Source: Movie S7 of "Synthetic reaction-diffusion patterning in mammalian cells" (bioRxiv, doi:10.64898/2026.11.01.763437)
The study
The authors build synthetic cell-cell signalling circuits in cultured mammalian cells, designed to combine short-range activation with longer-range inhibition, and film how reporter activity is distributed in confluent monolayers.

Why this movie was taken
It is a drug titration of Circuit 2 (experiment TRP830). By design, a contact-dependent receptor (SNIPR) drives production of its own ligand, EGFRvIII, and of secreted BMP4; BMP4 signalling drives a microRNA against EGFRvIII. Green is mCitrine, a nuclear (H2B-fused) reporter of the BMP-responsive BRE promoter, stabilised by TMP added at the start. The 5×5 montage has one condition per panel: columns are Shield1 (50, 100, 200, 400, 800 nM, left to right), which stabilises the SNIPR receptor; rows are DMH1 (0, 50, 100, 200, 500 nM, top to bottom), which inhibits BMP signalling. Palbociclib limits cell division. The exact host line is not stated (AD-293 or U2OS derivative). Images every 3 h, 0–60 h; clock printed. Scale bar 1 mm.

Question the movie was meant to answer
How do the level, timing and spatial distribution of BRE reporter fluorescence depend on Shield1 and DMH1 dose?

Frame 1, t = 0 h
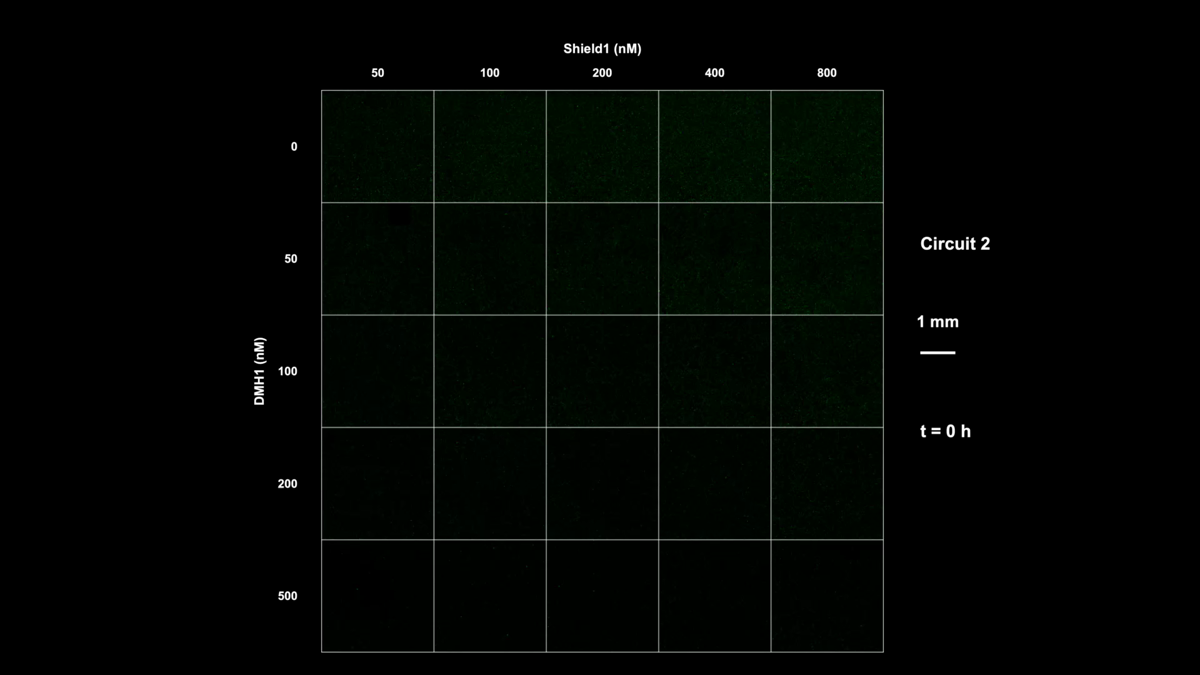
Each panel holds a monolayer of engineered cells that excite their neighbours by contact and restrain them with a diffusible signal. When a cell's SNIPR binds EGFRvIII on an adjacent cell, known SNIPR biology predicts that it is cleaved and frees a transcription factor, which here drives more EGFRvIII and secreted BMP4. BMP4 spreads beyond touching neighbours and activates receptor kinases and SMADs, switching on the microRNA that silences EGFRvIII. H2B-mCitrine reports the BMP response in nuclei, so it shows the inhibitory arm and reveals EGFRvIII only indirectly. Shield1 sets how much receptor survives, hence the activation gain. DMH1 blocks BMP receptor kinases, so it should dim the reporter directly while also releasing EGFRvIII from repression. Palbociclib limits division, so patterns should owe little to clonal growth.

The circuit is now close to its off state: mCitrine is faint, in scattered nuclei without distinct patches. Yet a dose trend already exists, with the most signal without DMH1, especially at higher Shield1, and almost none at 500 nM DMH1. BMP signalling is therefore probably already under way and drug-sensitive, perhaps because the drugs acted before the clock started. This frame cannot separate circuit-made BMP4 from basal or serum-derived BMP.

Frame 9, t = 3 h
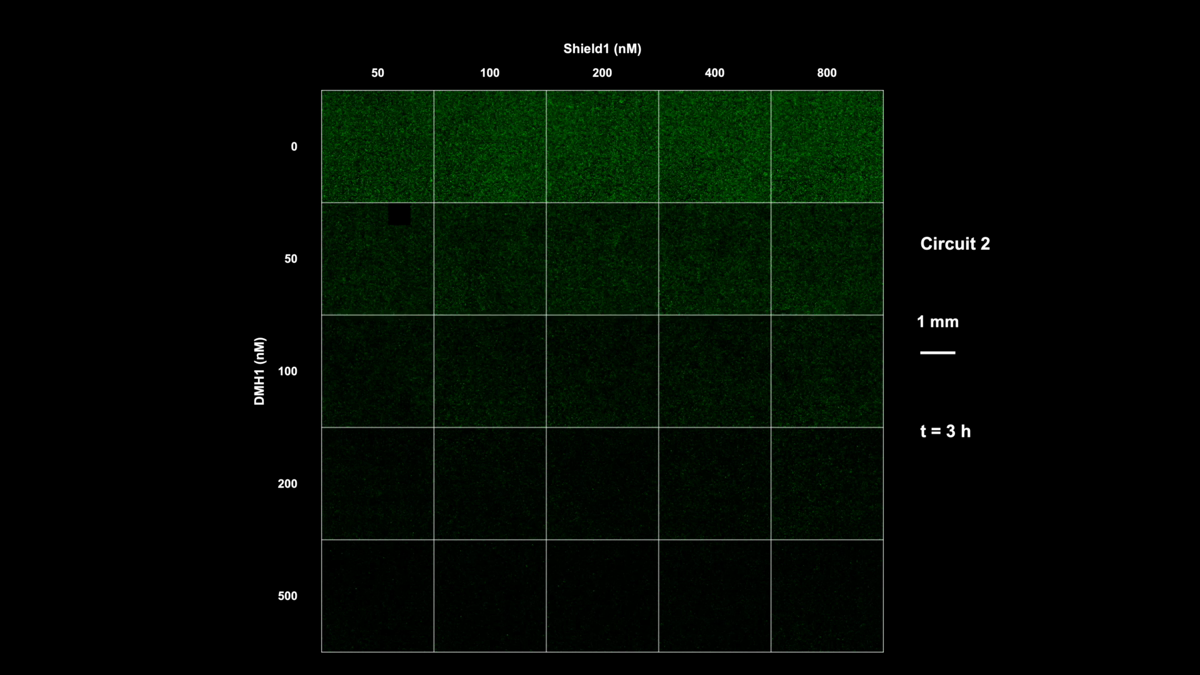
The cells now accumulate H2B-mCitrine wherever their BMP receptors are left free to signal. Without DMH1, nuclei across the whole monolayer have brightened sharply within one 3 h step. The rise is clearly smaller at 50 nM, weak at 100-200 nM and almost absent at 500 nM, so it depends on BMP receptor kinase activity.

Shield1 matters much less: even at 50 nM, undrugged cells are nearly as bright as those at 800 nM. Three hours is short for SNIPR cleavage, BMP4 synthesis and secretion, SMAD signalling and reporter maturation to run in sequence. Much of this first jump is therefore probably TMP rescuing reporter that BRE was already driving, with BMP from leaky expression, serum or earlier circuit activity.

Activation is fine-grained and monolayer-wide, with cell-to-cell variation but no distinct patches, so no spatial pattern is evident in the inhibitory arm yet. The sharp-edged square gap is probably a missing image tile, not silent cells.

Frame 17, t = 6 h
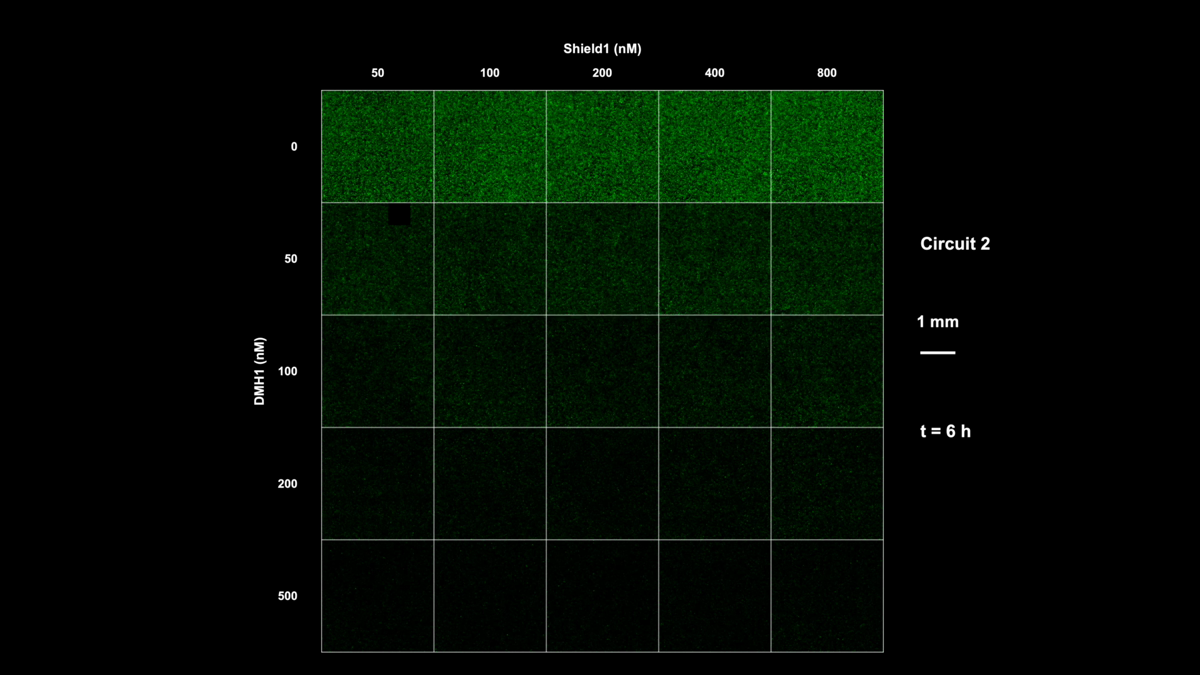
Cells with uninhibited BMP receptors keep making H2B-mCitrine: without DMH1, nuclei brighten again across the whole monolayer at every Shield1 dose. Under 50 nM DMH1 the change is slight at most, and at 100-500 nM there is no clear rise, so the gap between undrugged and drugged cells is widening.

All wells received TMP, so rescue of existing reporter should level off once production and loss balance, as the drugged cells seem to have done. The continuing climb without DMH1 therefore probably reflects sustained SMAD-driven transcription feeding a long-lived reporter, which makes brightness a running total of BMP signalling rather than its current strength.

Undrugged cells are somewhat brighter at 400-800 than at 50 nM Shield1, consistent with more SNIPR yielding more BMP4, but basal BMP could still supply much of the signal. Under DMH1, any extra BMP4 from derepressed EGFRvIII has not visibly overcome the receptor block. Activation remains fine-grained, without distinct patches.

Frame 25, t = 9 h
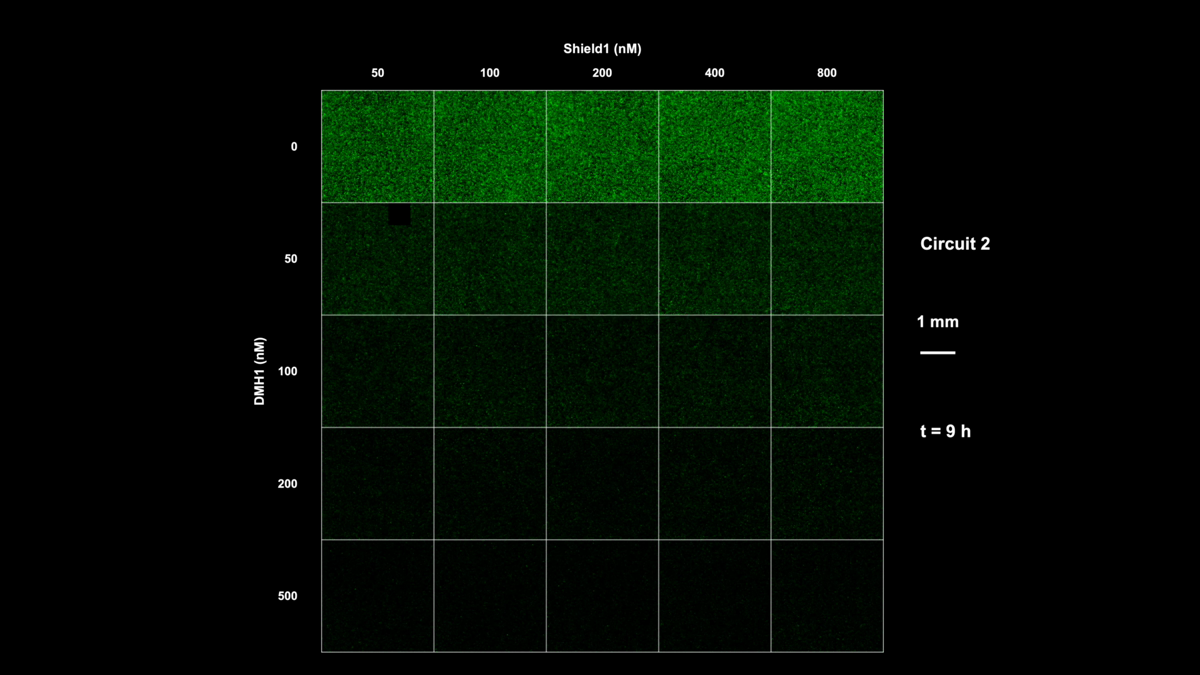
The undrugged cells are still producing H2B-mCitrine faster than they lose it: their nuclei brighten by about a fifth at every Shield1 dose, while cells under 50-500 nM DMH1 stay close to their 6 h level. With division limited, little reporter should be lost by dilution, so the flat signal under DMH1 probably means that BRE transcription there is low and roughly matched by protein turnover.

The Shield1 trend among undrugged cells is modest and is not growing: cells at 800 nM are about 1.2 times as bright as those at 50 nM, as they were at 3 and 6 h. Nine hours is plausibly long enough for SNIPR-driven BMP4 to be made, secreted and sensed, so a rising circuit contribution could have begun to widen this gap. It has not, so the shared rise probably comes mostly from basal or serum BMP; fetal calf serum carries active BMP4, BMP6 and BMP9 (PMC2663541). A faint Shield1 trend at 100-200 nM DMH1 was also there at 0 h.

Bright and dim nuclei remain finely intermixed, without distinct patches, as expected if BMP is shared broadly and cells differ in responsiveness.

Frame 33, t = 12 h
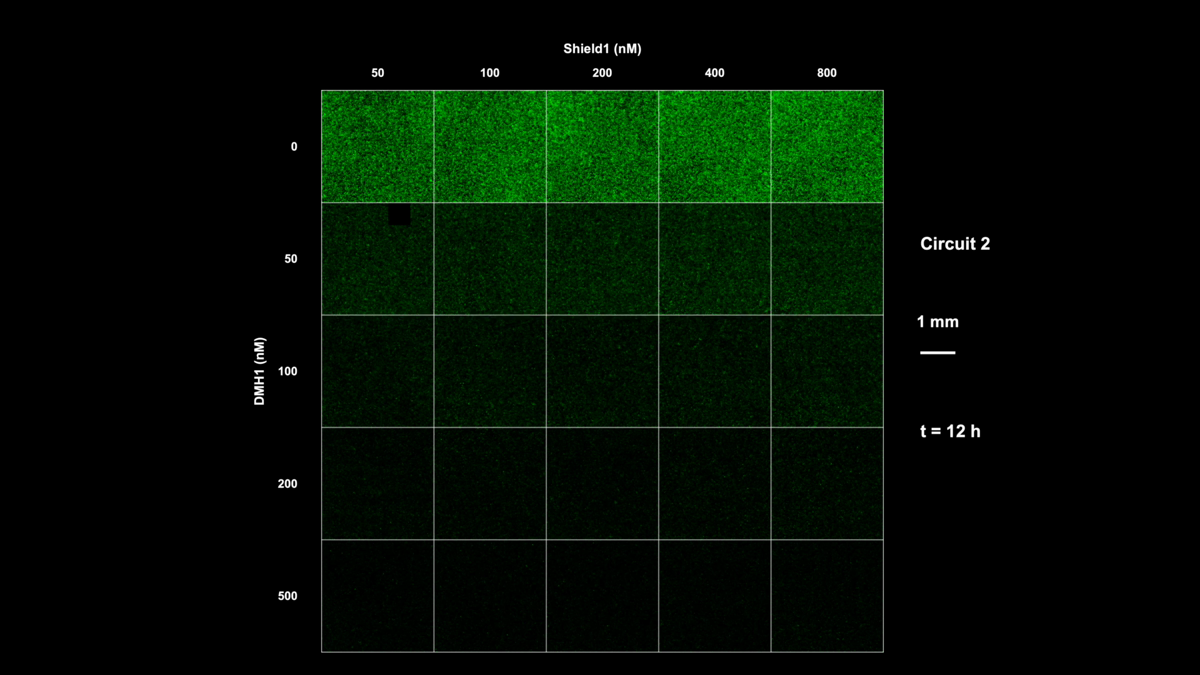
The undrugged cells keep adding H2B-mCitrine, brightening by about a sixth at every Shield1 dose, so cells at 800 nM are still only about 1.2 times as bright as those at 50 nM. Stabilised SNIPR therefore shows no growing effect on the BMP response yet, and a drive shared by all wells, probably basal or serum BMP, can account for most of the rise. BMP signalling should also be inducing the microRNA against EGFRvIII, but a long-lived reporter would keep rising for hours even if BMP production had begun to fall.

Broad, soft-edged unevenness is becoming visible among undrugged cells, such as a brighter corner at 200 nM Shield1, while bright and dim nuclei stay intermixed within it. A similar layout was faintly present at 3 h and has since deepened, which uneven illumination alone would not be expected to do. Local cell density or BMP build-up could cause it, so it is not yet evidence of self-organised patterning.

Cells under 50-500 nM DMH1 are essentially unchanged: whatever EGFRvIII derepression occurs there has not produced enough BMP4 to overcome the receptor block.

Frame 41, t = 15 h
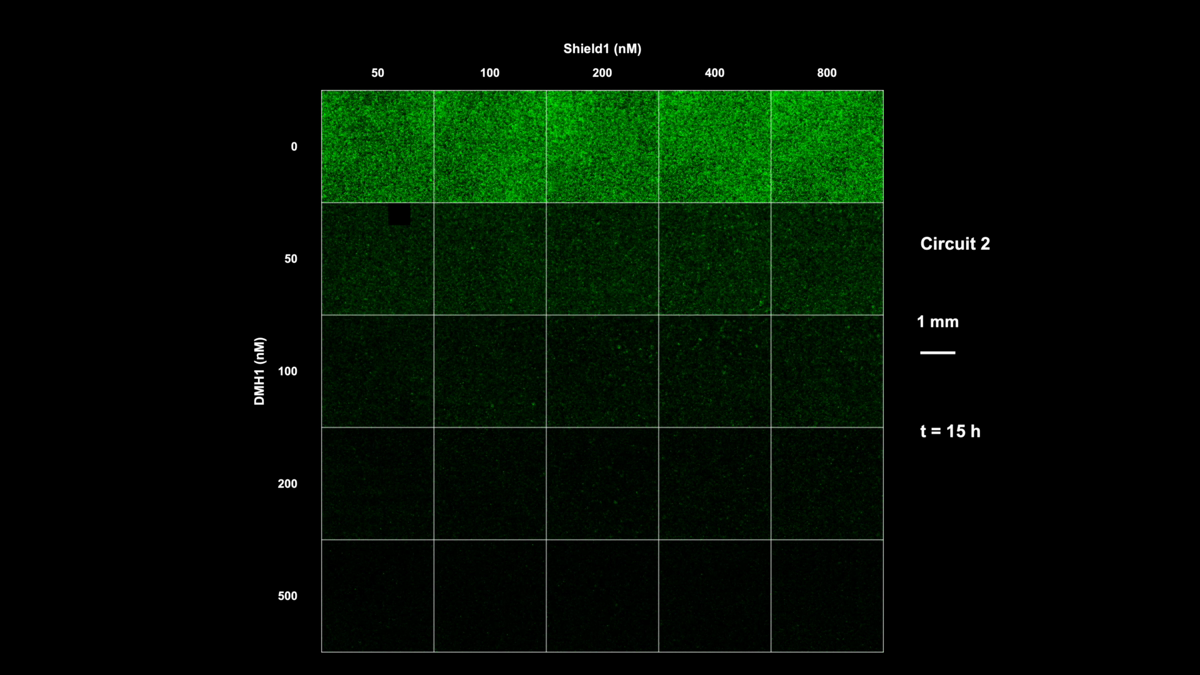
Small foci of BMP response are now emerging where DMH1 only partly blocks the receptors. At 50-200 nM DMH1, discrete bright spots stand out from the dim monolayer, about a dozen new ones per well at 200-400 nM Shield1 in most of these wells, fewer at 800 nM, and easiest to see at 100 nM DMH1. They are roughly 60 µm across at half brightness, so they are probably groups of a few cells rather than single nuclei.

A likely cause is that weakened microRNA repression lets neighbours lock into SNIPR-EGFRvIII activation and secrete enough BMP4 to drive BRE nearby despite the drug. This revises the 12 h view that the block holds everywhere. Bright dying or clumped cells could look similar, but the lack of clear spots at 500 nM DMH1 or at 50 nM Shield1 favours the circuit.

Undrugged cells keep accumulating H2B-mCitrine at nearly the same relative rate at all Shield1 doses. Their broad bright regions stay in place and intensify without breaking into spots, consistent with widespread BMP signalling.

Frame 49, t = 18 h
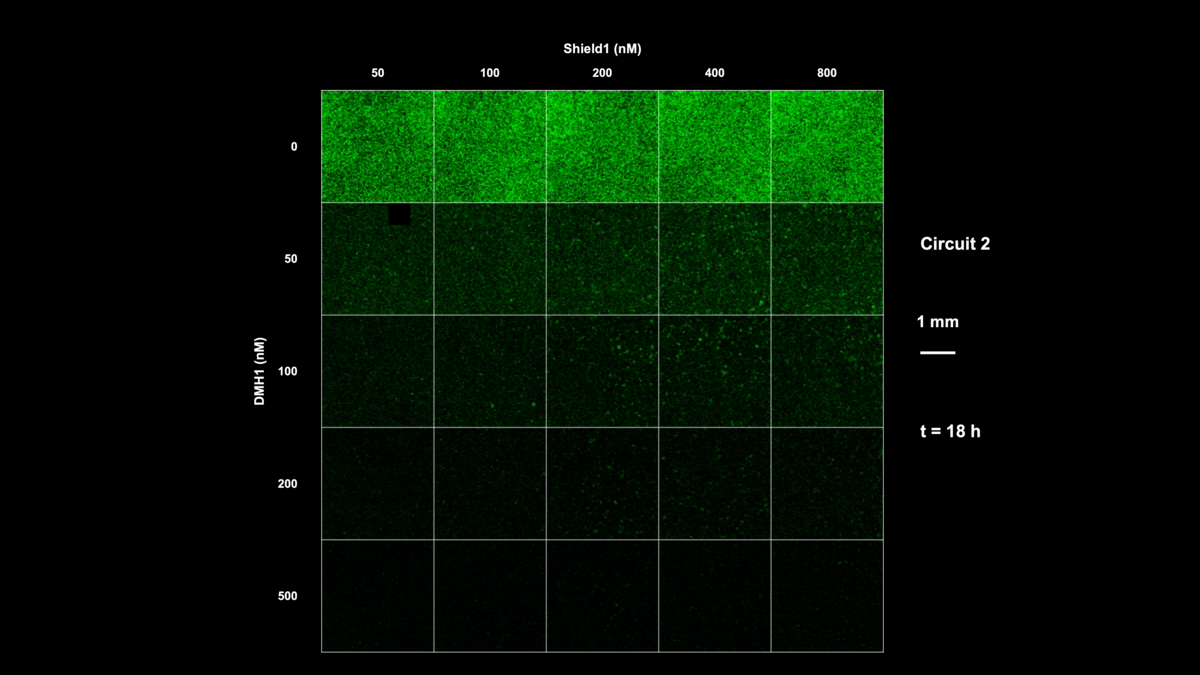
Scattered groups of cells under partial BMP block are now amplifying their own response. At 100 nM DMH1, foci seen at 15 h brighten in place and many new ones appear, mostly at 200-400 nM Shield1. Similar foci become clearer at 50 and 200 nM DMH1 with 200 nM Shield1 or more, while cells at 50 nM Shield1 still form few. This dependence on receptor stability strengthens the case for SNIPR-EGFRvIII activation over dying or clumped cells.

The foci multiply more than they spread, and the cells between them stay dim. Probably a few cells cross the activation threshold by chance, and BMP4 is concentrated enough only near them to overcome DMH1. Repression of EGFRvIII in neighbours could also limit spread, but slow contact relay would look the same so far. Foci are fewer and less distinct at 800 than at 400 nM Shield1, so more receptor does not simply mean earlier or more ignition.

Undrugged cells gain H2B-mCitrine without forming foci. At 500 nM DMH1, very faint specks begin to appear at 200-800 nM Shield1, so ignition may be starting there too beneath a strongly blocked readout.

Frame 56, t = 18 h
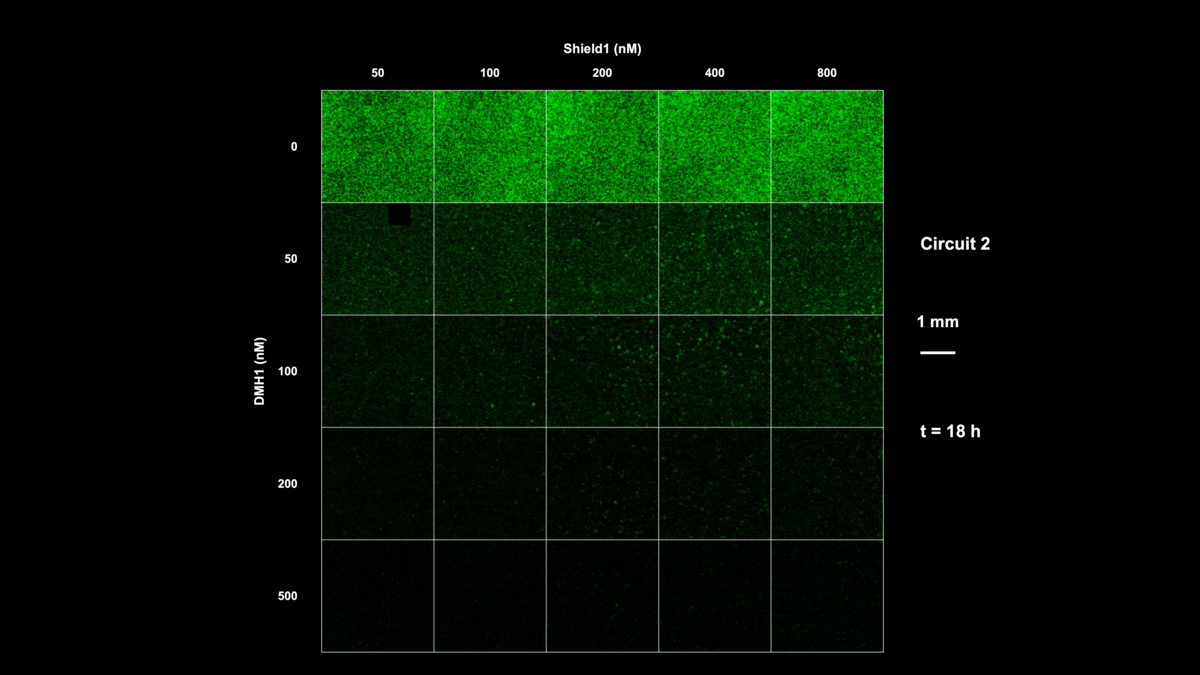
The cells are seen at the same 18 h time point as before, so no biological time has passed. The foci under 50-200 nM DMH1 keep the same positions and sizes, and the undrugged monolayers keep the same broad bright regions. Any slight differences in mCitrine are within display flicker, so this stillness should not be read as the BMP response levelling off or the foci having stopped growing.

The open question also stands: whether BMP4-induced repression of EGFRvIII is confining the foci, or contact relay through SNIPR is simply slow. Later time points can help separate these. Steady outward growth would favour slow relay, while foci that brighten but stay small would favour confinement, though DMH1 could also hide weakly responding neighbours because the reporter shows BMP signalling and not EGFRvIII itself.

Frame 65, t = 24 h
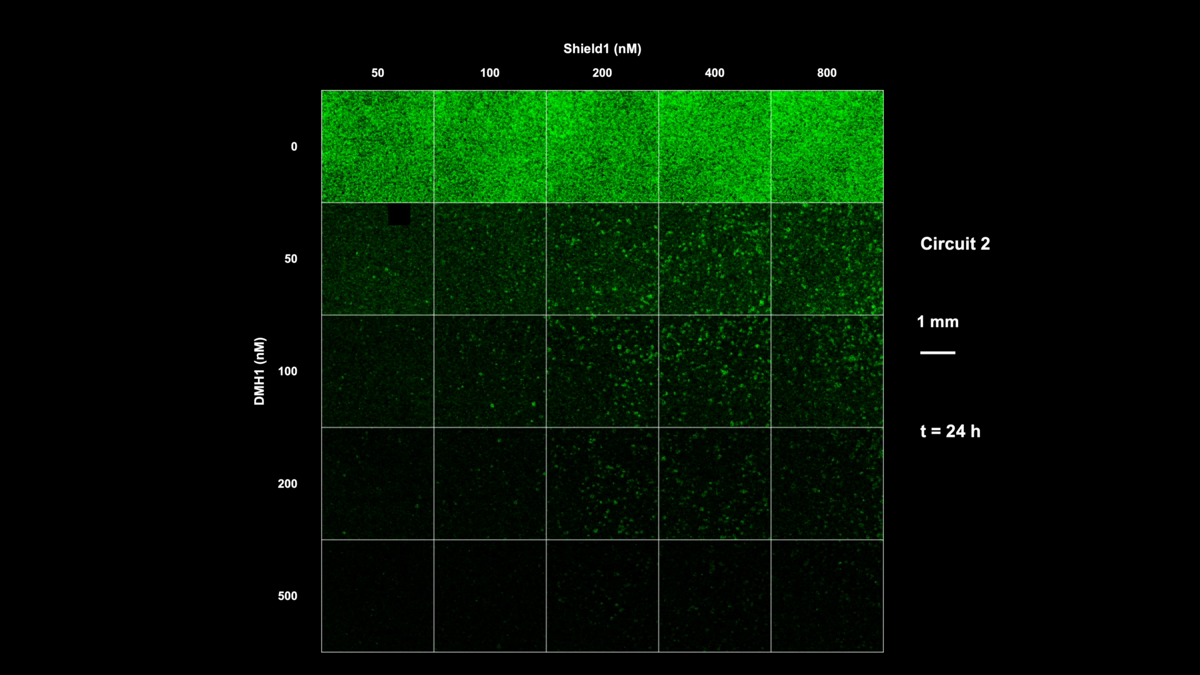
Cell groups under DMH1 are still igniting: between 18 and 24 h, existing foci brighten in place and many more appear, with the count in wells at 200-800 nM Shield1 and 50-100 nM DMH1 rising about two- to fourfold to 60-90. Neighbourhoods probably cross the SNIPR-EGFRvIII activation threshold at different times, then build up enough local BMP4 to drive BRE. Foci are still rare at 50 nM Shield1 and fewer and dimmer at 100 nM, so lower receptor stability seems to make ignition rarer or later.

Foci also multiply at 500 nM DMH1 with 200-800 nM Shield1, though they are faint. DMH1 therefore seems to dim the report more than it prevents ignition, and SNIPR activation may be wider than it looks.

Most foci stay compact, widening by only about 5 µm, while cells between remain much dimmer. The foci lie no closer together than random placement would give, so there is no sign that one focus seeds the next. Confinement and very slow relay both remain possible. Undrugged cells brighten by about 16% without foci.

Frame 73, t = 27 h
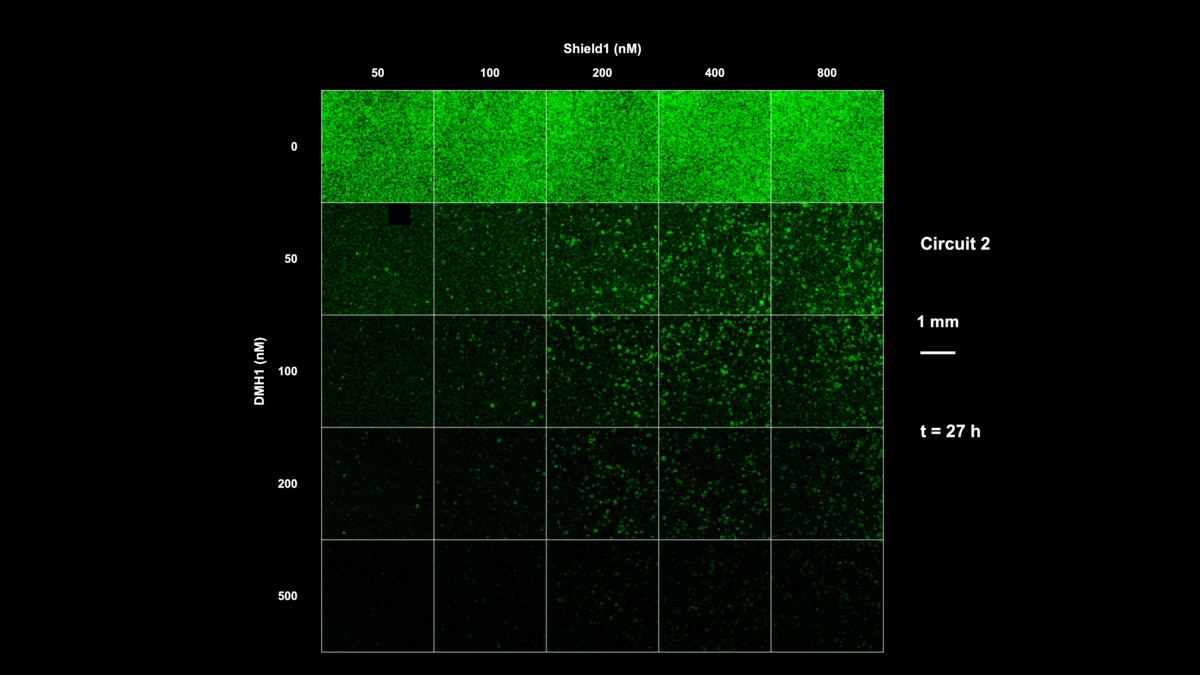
Activated cell groups keep adding H2B-mCitrine and new groups are still igniting, only slightly more slowly than over the previous 3 h. Under 50-200 nM DMH1 with 200-800 nM Shield1, well brightness climbs by about 7-20%, established foci become clearly brighter in place, and roughly 12-27 new ones appear per well. At 500 nM DMH1 the faint foci increase as well. Persistence in place fits self-sustaining SNIPR-EGFRvIII signalling with local BMP4, though a stabilised reporter would also outlast a brief pulse.

The foci do not travel as a wave: they brighten mostly at their centres. One added ring of cells would be barely resolved at this scale, however, so slow relay is still possible.

Foci are also crowded toward one side of some wells, notably at 100 nM DMH1 with 200 or 800 nM Shield1. Denser cell contacts there could make ignition easier, but uneven seeding or drug exposure cannot be separated.

Cells at 50 nM Shield1 under DMH1 barely change. Undrugged monolayers gain only about 3-5%, so their accumulation is slowing well short of the display ceiling.

